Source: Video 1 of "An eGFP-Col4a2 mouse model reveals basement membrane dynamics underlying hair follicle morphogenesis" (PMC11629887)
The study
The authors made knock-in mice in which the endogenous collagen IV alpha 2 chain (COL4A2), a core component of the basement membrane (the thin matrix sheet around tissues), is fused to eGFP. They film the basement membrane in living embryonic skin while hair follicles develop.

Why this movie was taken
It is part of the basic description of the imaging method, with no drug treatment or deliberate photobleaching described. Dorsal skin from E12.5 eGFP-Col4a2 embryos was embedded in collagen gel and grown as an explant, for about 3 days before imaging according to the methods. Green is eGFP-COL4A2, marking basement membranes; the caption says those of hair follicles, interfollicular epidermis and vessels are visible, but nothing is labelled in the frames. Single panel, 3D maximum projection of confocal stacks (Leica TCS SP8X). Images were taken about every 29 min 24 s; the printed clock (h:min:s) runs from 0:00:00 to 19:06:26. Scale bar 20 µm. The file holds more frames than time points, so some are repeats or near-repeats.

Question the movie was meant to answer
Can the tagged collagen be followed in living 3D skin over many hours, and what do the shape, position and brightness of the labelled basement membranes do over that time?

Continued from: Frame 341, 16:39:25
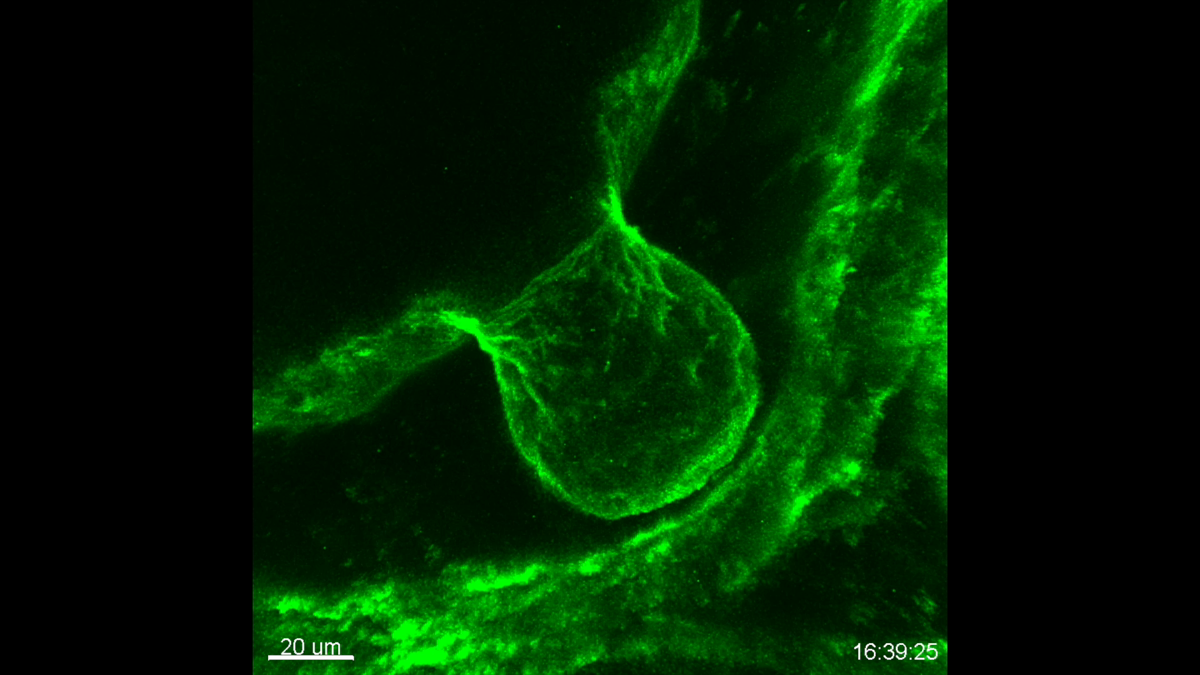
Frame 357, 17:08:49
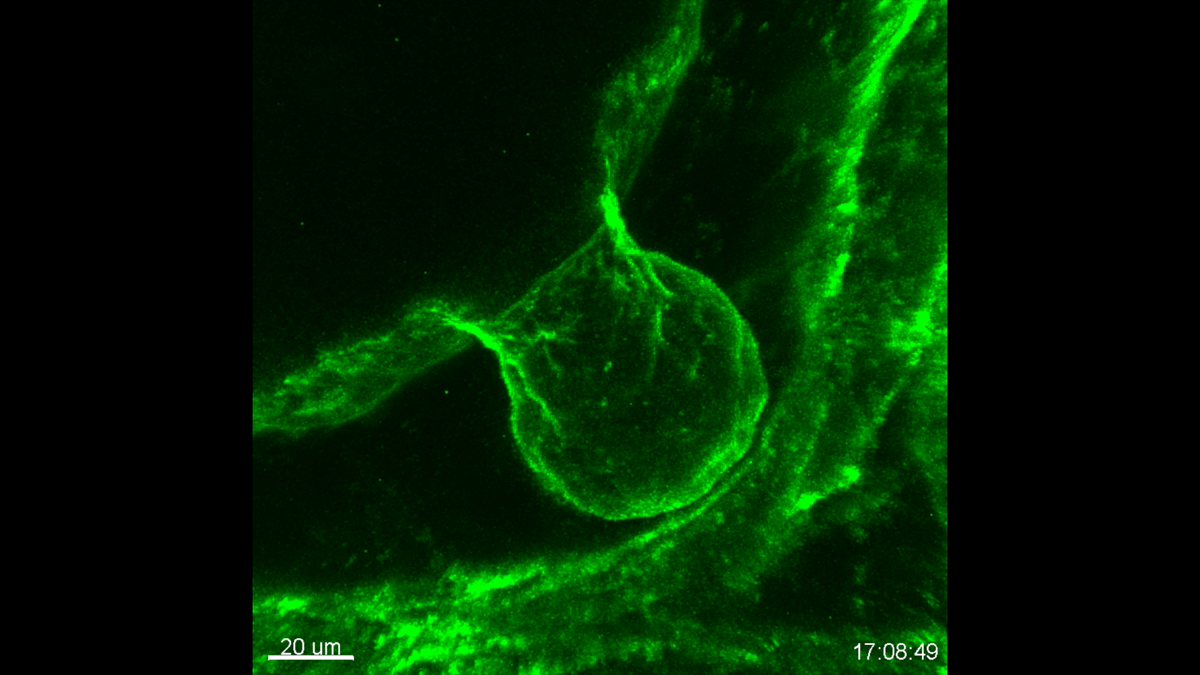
The follicle shifts sideways instead of lengthening. Its vessel-facing edge advances about 2 µm and its opposite flank draws in by a similar amount, while its deepest edge stays level, so the last extension has paused. The neck corner away from the vessel follows by roughly 1–2 µm, so tissue displacement probably contributes.

The vessel-facing flank comes to a blunt corner again and the inner line separates into a clear arc beside an unbroken rim. The smooth curve was therefore a brief release, and this stretch of basement membrane keeps buckling. The shoulder rounds up, deepening the crease at its neck corner, where a bushy fan of strands resolves into fewer, longer ones, probably folds merging under compression or collagen IV aligned by tension.

The dermal gap narrows almost to contact at the blunt corner, so pressure transmission stays plausible. Farther along the vessel, diffuse collagen IV condenses into a streak and the bent ridge shortens to a bar, probably by bunching or wall tilt, since neighbouring patches dim.

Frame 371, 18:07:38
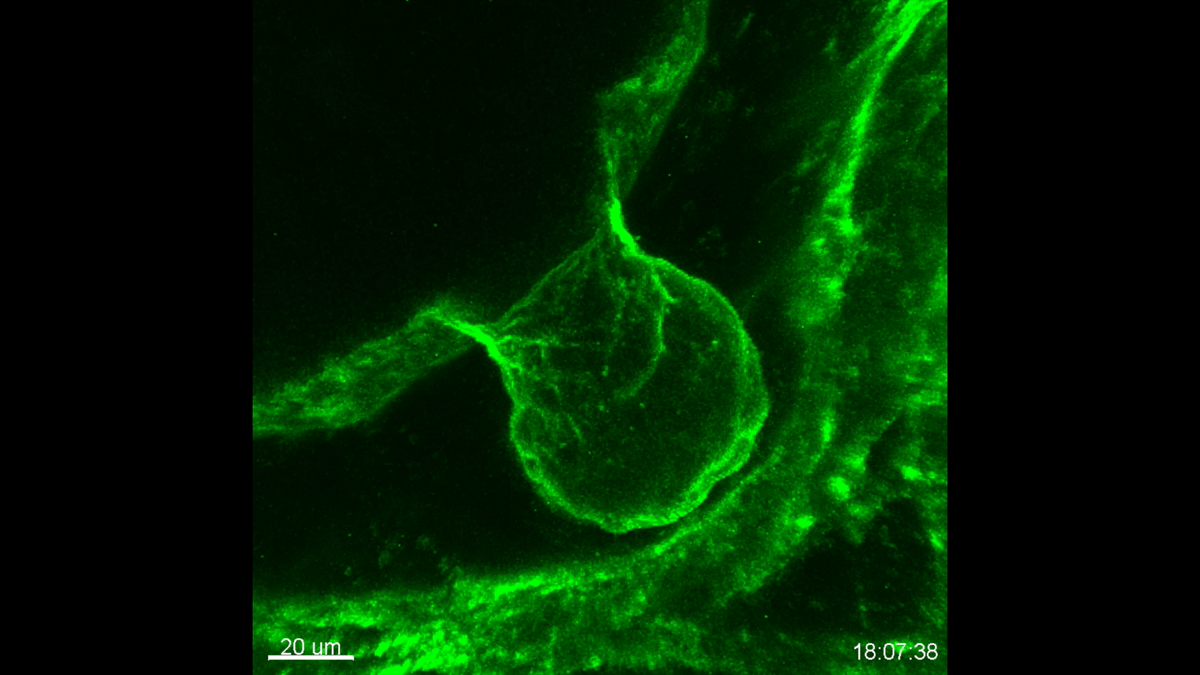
The follicle extends again after its pause, and its basement membrane wrinkles on both flanks as it does. The deepest edge stays level for half an hour, then advances about 3 µm; the neck corners sink only 1–2 µm, so true lengthening is probably near 2 µm, again in a pulse. The vessel-facing flank buckles first: by 17:38 a step has formed below the blunt corner, and it then becomes scalloped, with small loops between rim and inner line. The opposite flank deepens a notch and gains loops only later. Indentations this small could follow individual epithelial cells bulging, or slack buckling as the bud changes shape. Because the far flank has no vessel beside it, vessel contact alone cannot explain the wrinkling.

Strands at the vessel-side neck join into one curved line about 35 µm long, probably a merged fold, while the opposite flank's strand breaks up.

The vessel's bright bar splits into separate patches by 17:38, supporting rearranged collagen IV or changed depth over stable deposition.

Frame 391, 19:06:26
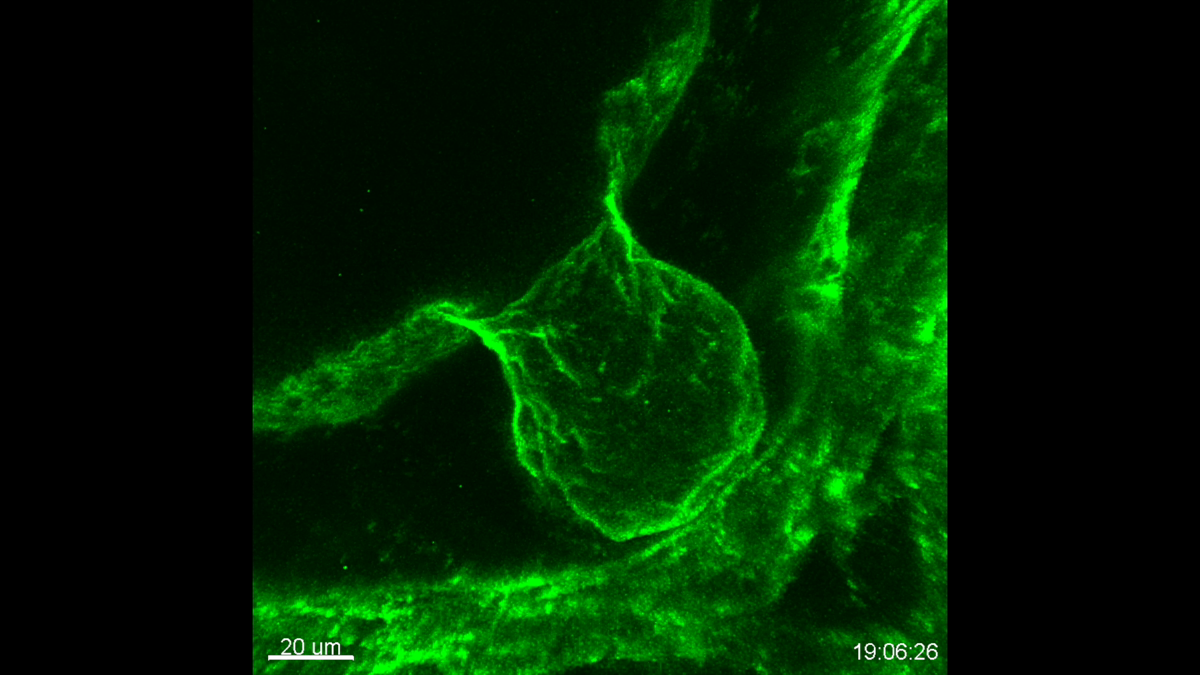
The follicle ends the movie tapering to a blunt point as its basement membrane straightens beside the tip. Its deepest edge is nearly still for half an hour, then advances about 2 µm while the neck sinks about 1 µm, so true lengthening is only about 1 µm. The vessel-facing scallops merge into one narrow inner line beside the rim by 18:37, then nearly flatten. This favours slack over a lasting imprint of individual cells. On the opposite flank, strands branch inward above the notch, while the rim from there to the tip becomes straighter and thinner, probably pulled taut as epithelial cells push at the tip.

The 35 µm vessel-side line breaks into short branches, so that merged fold was temporary. The dermal gap nearly closes beside the tip, while a vessel streak forms a hook, then scatters, probably through wall-cell movement or changed depth.

Over 19 hours, tagged collagen IV remains traceable on a growing bud without a sustained visible breach, but brightness alone cannot separate new collagen from refolding.

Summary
The follicle grows by pushing epithelium into the dermis inside a basement membrane that enlarges and refolds without a sustained visible breach. Between 0:00 and 19:06 the deepest edge descends about 34 µm. Neck and tissue movement account for roughly 6 µm, leaving about 28 µm of lengthening, or about 1.5 µm per hour, unevenly paced. The bud widens from about 49 to 59 µm by 9:18, then lengthens at nearly constant width. Epithelial division, rearrangement or both could drive this; neither is visible.

Collagen IV gives the sheet strength, yet it stays flexible. A strand edging the follicle's probable mouth breaks up by 4:54. Neck strands and rings repeatedly merge, split and disappear within 30–60 min, probably as folds redistribute slack. Brief kinks (6:22) give way to recurring steps and scallops facing the vessel, and both flanks wrinkle by 18:07 before the tip tapers at 19:06. The neighbouring vessel's facing wall recedes and curves around the bud, while its collagen IV continually regroups. A side branch comes into view by 9:18, probably by moving into the imaged depth.

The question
The movie clearly answers the tracking part: eGFP-COL4A2 outlines the same bud from 0:00:00 to 19:06:26 without fading of its rim. It also shows shape and position well: a rounded bud (0:00, 7:50) descends (11:16, 15:11) and becomes wrinkled and tapered (19:06). Brightness is answered only partly. The edge-on rim grows nearly twofold brighter at its peak, mostly by about 12 h, but the sheet seen face-on over the bud does not. Edge-on overlap, folding and tilt may therefore supply much of the rise, although collagen IV signal also rises at the base of growing follicles in other skin (PMC10557719). Signal in the adjoining epidermis and dermis falls where tissue may have left the imaged depth. The movie therefore cannot measure synthesis, loss or turnover. One explant without an untagged comparison also cannot establish normal growth.

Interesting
1. *The covering gains contour while keeping surplus.* The visible outline grows from roughly 100 to 165 µm, yet folds increase and the rim brightens. This suggests added collagen IV or sheet drawn from the epidermis, beyond stretching alone. In the study's own bleaching movie, a bleached patch near a follicle's tip stays dark for about an hour, then regains a little over half its neighbours' brightness by 5.7 h. Addition is thus plausible over this movie's hours, but too slow for changes within 30 min, which are more likely refolding. In another tagged mouse, recovery over 10 min was below 15% (PMC10557719). Confidence: high for the outline, moderate for added collagen. Bleached marks followed in a 3D volume, with blocked secretion, could separate addition from sliding sheet.

2. *The neck narrows late.* The distance between its outer corners stays near 52–54 µm until about 10:17, then falls to about 47 µm at 15:11 and 45 µm at 19:06, as collagen IV lines connect the corners. Neck constriction has been filmed in other mouse follicles, where a contractile ring of fibroblasts surrounds the placode (PMC10866703); epithelial constriction or tissue rotation could also produce it here. Confidence: moderate. Three-dimensional segmentation, myosin imaging and local laser cuts could distinguish these.

3. *The vessel wall yields to the bud.* Their gap shrinks from about 15–17 µm to near contact. The facing wall retreats early, stalls around 6–11 h while the bud's tip slows, then retreats again as it speeds up. The two do not match step by step, so dermal pressure is plausible but common tissue movement or independent vessel remodelling is not excluded. Confidence: low to moderate. Endothelial and dermal labels, with bud ablation, could test this.

